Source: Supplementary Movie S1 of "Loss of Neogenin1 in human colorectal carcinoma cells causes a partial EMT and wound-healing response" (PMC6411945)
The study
The authors knock down NEO1, a receptor found at epithelial adherens junctions, with siRNA in Caco-2 cells, a human colorectal cancer line that grows as epithelial islands. They compare these with control-siRNA cells for junctions, cytoskeleton, gene expression and cell movement.

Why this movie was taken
It illustrates the image processing used before measuring lateral cell movement in islands. It is a split panel of one time-lapse before and after smoothing; the left (grainier) half appears to be before and the right half after, though the panels are unlabelled. Sequences were processed with an image stabilizer, then smoothed with a running average over 50 time-frames. The images are greyscale and look like transmitted light, with no fluorescent marker mentioned. Original recordings were one image every 15 s for 30 min; this file has 50 frames, and which part of the recording they cover is not stated. Whether these cells had control or Neo1 siRNA is not stated. No scale bar or clock.

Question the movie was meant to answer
What movements of cells and their contents can be seen in the time-lapse, and how does temporal smoothing change what is seen?

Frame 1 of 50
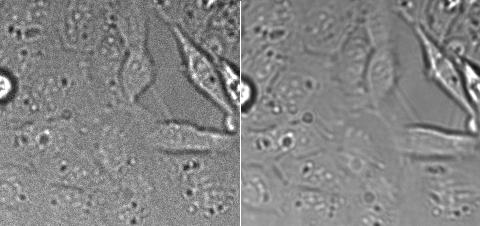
Caco-2 cells form a cohesive epithelial sheet, in which E-cadherin at adherens junctions couples each cell to its neighbours and to a contractile actomyosin cortex. Cells in such islands can still shift sideways by extending protrusions, remodelling their adhesions and pulling on one another. NEO1 sits at these junctions, so the study asks whether losing it changes that lateral movement; this clip shows how the recordings were prepared, and its siRNA condition is not given.

At the start, most cells are well spread and thin, so their borders are barely visible and mainly nuclei and refractile granules, probably vesicles or lipid droplets, stand out. The sheet is not closed: flat cells and a thicker, spindle-shaped cell border an apparently cell-free gap. The spindle cell tapers at both ends, suggesting it is under tension between anchored tips. Faint straight strands at the gap margin may be retraction fibres or thin protrusions. A rounded, highly refractile cell could be mitotic, dying or loosely attached.

The smoothed half reveals nuclear outlines and some borders more clearly, as expected for structures that stay put across 50 images, about 12 minutes at the original interval. Faster granule motion would be blurred there. One frame cannot yet show movement.

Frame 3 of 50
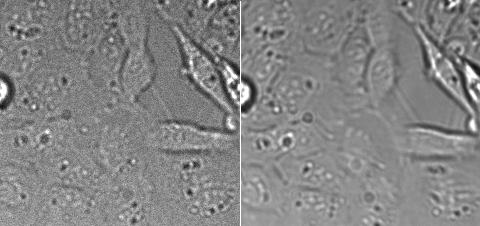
Two movements stand out, the larger in the rounded, refractile cell. In the unsmoothed half it holds still at first, then shifts by about a sixth of its diameter while granules in the spread cells beside it keep nearly the same places. This is therefore the cell's own displacement rather than whole-field drift. A quick step without visible protrusion suggests weak attachment, so that currents or tugs from neighbours can rock it. Mitotic and dying cells also round up and loosen, so its identity stays open.

The spindle cell raises a small, pale nub from its gap-facing flank, only a faint smudge in frame 1 and distinct in frames 2 and 3. A bleb or a short actin-driven protrusion could appear this fast, within about 15 s at the original rate. Its body, the spread cells and the gap margin do not visibly change, which fits substrate adhesions and junctions that usually remodel over minutes. Granule changes barely exceed the noise.

The smoothed half places the rounded cell near where this step takes it, consistent with its spending much of the averaged window there. Smoothing hides both the step and the nub.

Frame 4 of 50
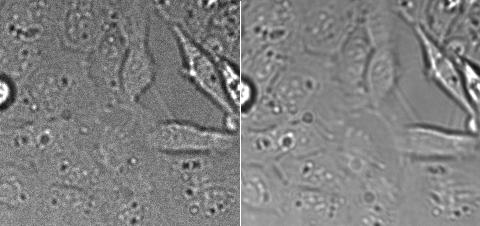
The spindle cell withdraws the small nub on its flank: distinct at frame 3, it is now weaker and the cell edge beside it has become bright. Appearing and shrinking within about 45 s at the nominal interval, it is a first sign that this patch of cortex is active.

The rounded cell shifts again, slightly farther over the neighbouring spread cell, while the granules next to it keep their places. This small displacement is again the cell's own rather than drift of the field. It still shows no protrusion, so loose attachment with passive rocking remains the likeliest cause, though slow pulling by a hidden contact is possible.

The spread cells and the spindle cell's body show no clear displacement over this interval, nominally 15 s. Nuclei and borders beside the gap stand out slightly better while the whole field darkens a little, so a change in illumination or focus is more likely than sudden junction or cytoskeletal remodelling. The larger vesicles hold their positions, suggesting they are tethered or confined by the crowded cytoplasm. The smoothed half barely registers these changes, because one image contributes little to its long average.

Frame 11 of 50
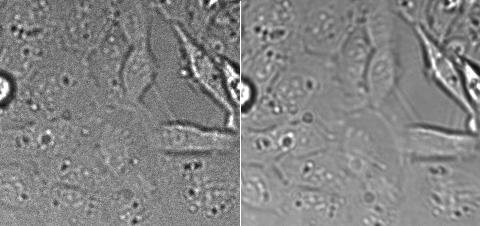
The spindle cell now pushes a longer, short-lived protrusion into the cell-free gap from the flank patch that bore the first small nub. The flank is smooth again by frame 6. A nub appears at frame 7, and by frames 8 to 9 it is a thin, straight finger, about a quarter as long as the rounded cell is wide. It then shortens, and by the current frame is a round bead still standing off the cell edge. At the nominal interval this takes about a minute, far faster than the cell body, which stays anchored at both ends.

The slender finger suggests an actin-driven protrusion or membrane tube whose tip gathers into a bead as it retracts. A narrow bleb, inflated where cortex is weak and pulled back by regrown actomyosin, is also possible, since no label shows actin. Either way, it produces no advance into the gap.

The cell's lower foot broadens briefly around frames 5 to 8, then narrows to a straight column. The rounded cell only jitters, which favours passive rocking over slow pulling. The spread cells' vesicles largely keep their places relative to one another. The smoothed half shows no comparable finger, because averaging dilutes so brief an event.

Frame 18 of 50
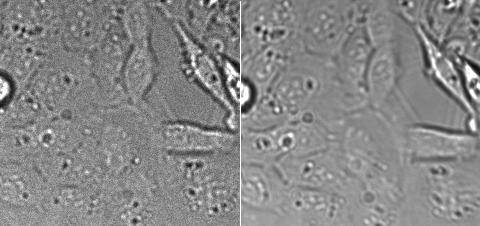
The spindle cell draws its protrusion back slowly while the same patch of flank stays active. The bead, still proud of the edge at frame 11, moves in against the flank by about frame 15. A second, smaller nub appears just beneath it around frames 12 to 13 and persists, and by the current frame the bead is duller and the flank beside it is uneven.

At the nominal interval this takes nearly two minutes. Blebs in other cells retract over 1–2 min [PMC4632591], and recur where the cortex is weak, so blebbing fits. The lingering bead also allows a retracting actin-based protrusion. Neither yields net advance.

The cell's lower foot bends from about frame 12 near its contact with the neighbouring cell, and around frames 15 to 16 a small, pale bulge appears and vanishes at that neighbour's edge beside the foot. Local adhesion or tension adjustment could explain the bend, and a brief membrane bulge the second event, while the body stays put. The gap does not close. The smoothed half keeps only the stable outline.

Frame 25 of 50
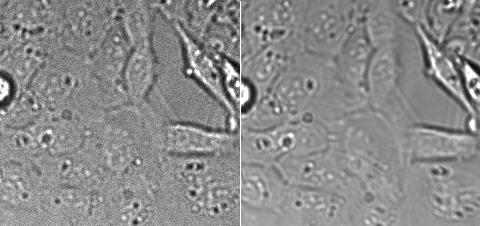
The spindle cell's flank probably completes another bleb cycle at the same active patch. The bead loses its bright core and by frames 20 to 21 the patch, lower nub included, has become a pale, rounded bulge with a thin rim, while the unevenness above it smooths out. The bulge then shrinks and condenses, and by the current frame only a compact, bright bead remains against an otherwise clean edge. At the nominal interval, bulging and retraction together take under two minutes.

A smooth, round bulge that dims as it swells and brightens as it contracts strengthens the case for a bleb: fluid inflates membrane detached from the cortex, then rebuilt actomyosin probably gathers it in. No marker confirms this.

The cell's lower foot loses its kink and straightens, perhaps from a change in tension or adhesion, but the cell body does not advance. The surrounding sheet changes little: the elongated cell below the gap slips slightly along the gap's lower margin, barely more than the noise. The smoothed half keeps a steady, angular flank without a separate bulge.

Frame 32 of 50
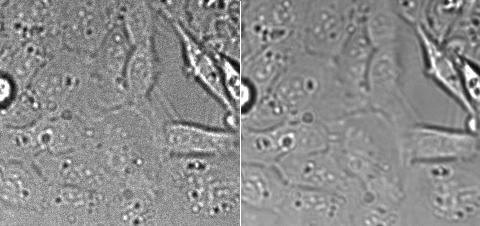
The spindle cell's activity shifts from its flank to its lower foot. The foot, a straight column through frame 28, is by frame 29 a rounded knob below a narrow neck, bulging slightly into the gap, and it stays rounded to the current frame. At the nominal interval this takes about 15 s. Local contraction could have squeezed cytoplasm into a bleb-like swelling, or lower tension could have let the foot round up; the contact with the cell below appears to hold.

The flank bead fades over the same interval, with a weak second bump just below it around frames 28 to 30, leaving a small, pale bump by frame 32. This fits slow resorption plus a faint new bulge. Contraction elsewhere could link the two sites through internal pressure, but the timing alone does not show it.

Behind the spindle cell, a faint oblique border starts giving way around frames 30 to 32 to an arched, higher-contrast edge, perhaps a fold, ruffle or locally thickened margin.

The spindle cell does not advance, while the tapered cell across the gap creeps slightly toward it. The smoothed half already showed a rounded foot, a blend of all the foot's shapes, and hides the switch.

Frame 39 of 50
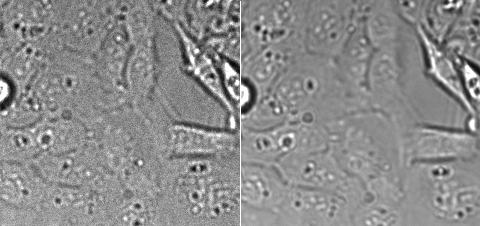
The spindle cell reverses the change at its lower foot. The foot stays a rounded knob through frame 34, starts to elongate at frame 35, and by frame 37 is again a straight column, still in contact with the cell below. Recovery within about a minute at the nominal interval argues against lasting detachment. A retracting bleb-like swelling or renewed tension along the foot would both fit.

As the foot straightens, the old flank patch revives: its pale bump becomes a distinct bright nub by frame 37 and remains, slightly smaller, at frame 39. Flank and foot have now traded activity in both directions, which modestly supports coupling through internal pressure, though two exchanges could be coincidence. Fainter nuclei and borders across the gap suggest a slight focus shift, not junction loss.

Behind the spindle cell, the arched edge reaches full contrast by about frame 34 and persists. So local a change is more likely a fold, ruffle or thickened cell margin than focus.

The tapered cell's lower border creeps toward the spindle cell, and the elongated cell below the gap, with the granules beneath it, slides along the gap's lower margin and slightly away from the gap while the spindle cell stays put. The smoothed half keeps the foot rounded and hides its switch.

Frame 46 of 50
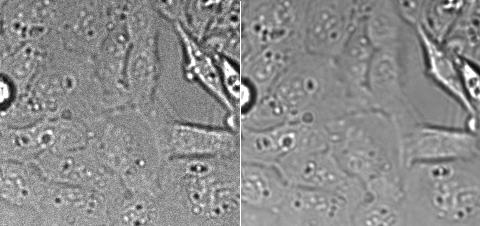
The spindle cell blebs again from its flank, this time while its lower foot is also swollen. The old nub shrinks after frame 40 and is only a faint bump by frame 43. The foot, a straight column at frame 40, widens from its base at 41 and by frame 43 is a rounded knob bulging into the gap. At frame 44 a new round bulge appears just below the old nub, and by frame 46 it has condensed into a bright bead. Nominally, it emerges within about 15 s and condenses within another 30 s, fitting rapid inflation followed by probable actomyosin recapture.

Because the foot stays rounded, though slightly narrower by frame 46, simple exchange of activity between the two sites is weakened. A contraction raising pressure throughout the cell could swell both sites, or each could be controlled locally.

The spindle cell's body still does not advance. Across the gap, the tapered cell's pointed lower border keeps straightening and edges toward it, so the slow movement belongs to the flat cells rather than the blebbing one. The arched edge behind the spindle cell loses some contrast but remains. The smoothed half shows no separate bulge.

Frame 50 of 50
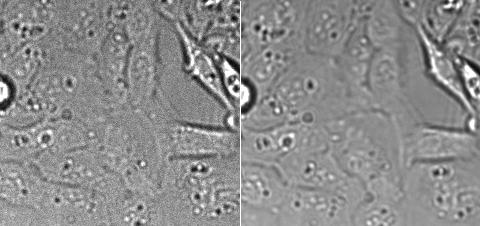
The spindle cell finishes resorbing its latest bleb. The bright bead stands clear of the flank at frame 46, is smaller and closer to the edge at 47, merges with it at 48, and by 49 to 50 has left a blunt corner with a thin, pale lip. From its appearance at frame 44, the whole cycle nominally lasts about 75 s, consistent with bleb retraction over 1–2 min in other cells [PMC4632591]. Regrown actomyosin probably pulled the membrane in, though no label shows it.

The lower foot stays rounded throughout, so flank retraction does not require it to straighten. This further weakens simple exchange of activity and favours local control of cortex or adhesion at each site.

The tapered cell across the gap continues to straighten its lower border toward the spindle cell, adding to a slow advance that, since about mid-clip, has narrowed the gap by roughly a tenth. The elongated cell below the gap also keeps sliding along its margin. The spindle cell does not move with them, so its repeated surface activity produces no visible advance.

The smoothed half, which now averages mainly images beyond this clip, shows slow shifts and persistent outlines but no brief blebs, as suits tracking slow displacement.

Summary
Caco-2 cells couple through adherens junctions and contractile actomyosin, so membrane activity, substrate grip and neighbour tension together determine movement. Here, the spindle cell stays anchored while repeatedly forming short-lived protrusions from one flank patch: a nub (frames 2–4), a thin finger that retracts as a bead (7–18), a round bulge (18–25), a second nub (37–43) and a last bulge (44–50). At the nominal 15 s interval, the last cycle takes about 75 s. Its lower foot bends near frame 12 and switches between column and knob near frames 29, 35 and 43.

Over about 12 nominal minutes, the flat cells also move. Until about frame 18 much of the shift is shared across the field, including the spindle cell, and may be residual drift. Afterwards the spindle cell and the cells farthest across the sheet hold nearly still, while the elongated cell below the gap and the granules beneath it keep sliding along the gap's lower margin, slightly away from the gap. In the second half this reaches about an eighth of the rounded cell's diameter. The tapered cell bordering the gap loses its pointed lower outline as its border straightens toward the spindle cell, narrowing the gap by roughly a tenth in that half. Behind the spindle cell, an arched edge forms around frames 30–34. The rounded cell makes one quick step (2–3), jitters, then creeps slightly.

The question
The movie answers partly. The unsmoothed half shows fast events: flank protrusions, foot switching and the rounded cell's step. Comparing frames 1, 25 and 50 shows slower sideways movement of flat cells, whose granules travel with them; individual granules show no clear directed transport.

Smoothing suppresses noise and brief blebs, reveals nuclei and faint borders, and preserves slow displacement: the cell below the gap shifts there too. Each smoothed image averages the matching unsmoothed image and the 49 that follow, so the smoothed half runs ahead in time, and only its first image covers exactly the 50 images shown. By the end it mostly reports images outside this clip. Stabilization, brightness and focus changes also limit comparison. Without an siRNA label, the movie says nothing about NEO1's effect. Other work found bleb-like extrusions between NEO1-depleted Caco-2 cells and lower junctional tension [PMC4821876], but the protrusions here face a free gap, so they do not identify the condition.

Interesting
1. The spindle cell repeatedly protrudes at one flank patch, possibly because its cortex or membrane attachment is weak there. I am confident about recurrence, moderately confident that the round bulges are blebs, and unsure about the thin finger, which could be actin-driven. Imaging membrane, F-actin and myosin, then inhibiting myosin, would distinguish them.

2. The foot changes shape reversibly without clear detachment. It could reflect local contraction, pressure or adhesion changes; overlap with flank activity argues against simple alternation. The shape change is clear, its cause uncertain. Traction-force microscopy with a paxillin reporter, plus local laser cutting of the cortex, could test these explanations.

3. Flat cells shift unequally, and the tapered cell seems to spread while the spindle cell stays put. Neighbours may be pulling together, or each cell may be spreading by itself. I am fairly confident about unequal displacement, less so about spreading, because focus alters border contrast. Tracking nuclei against fixed beads with labelled membranes and E-cadherin, then disrupting junctions, would test coupling.

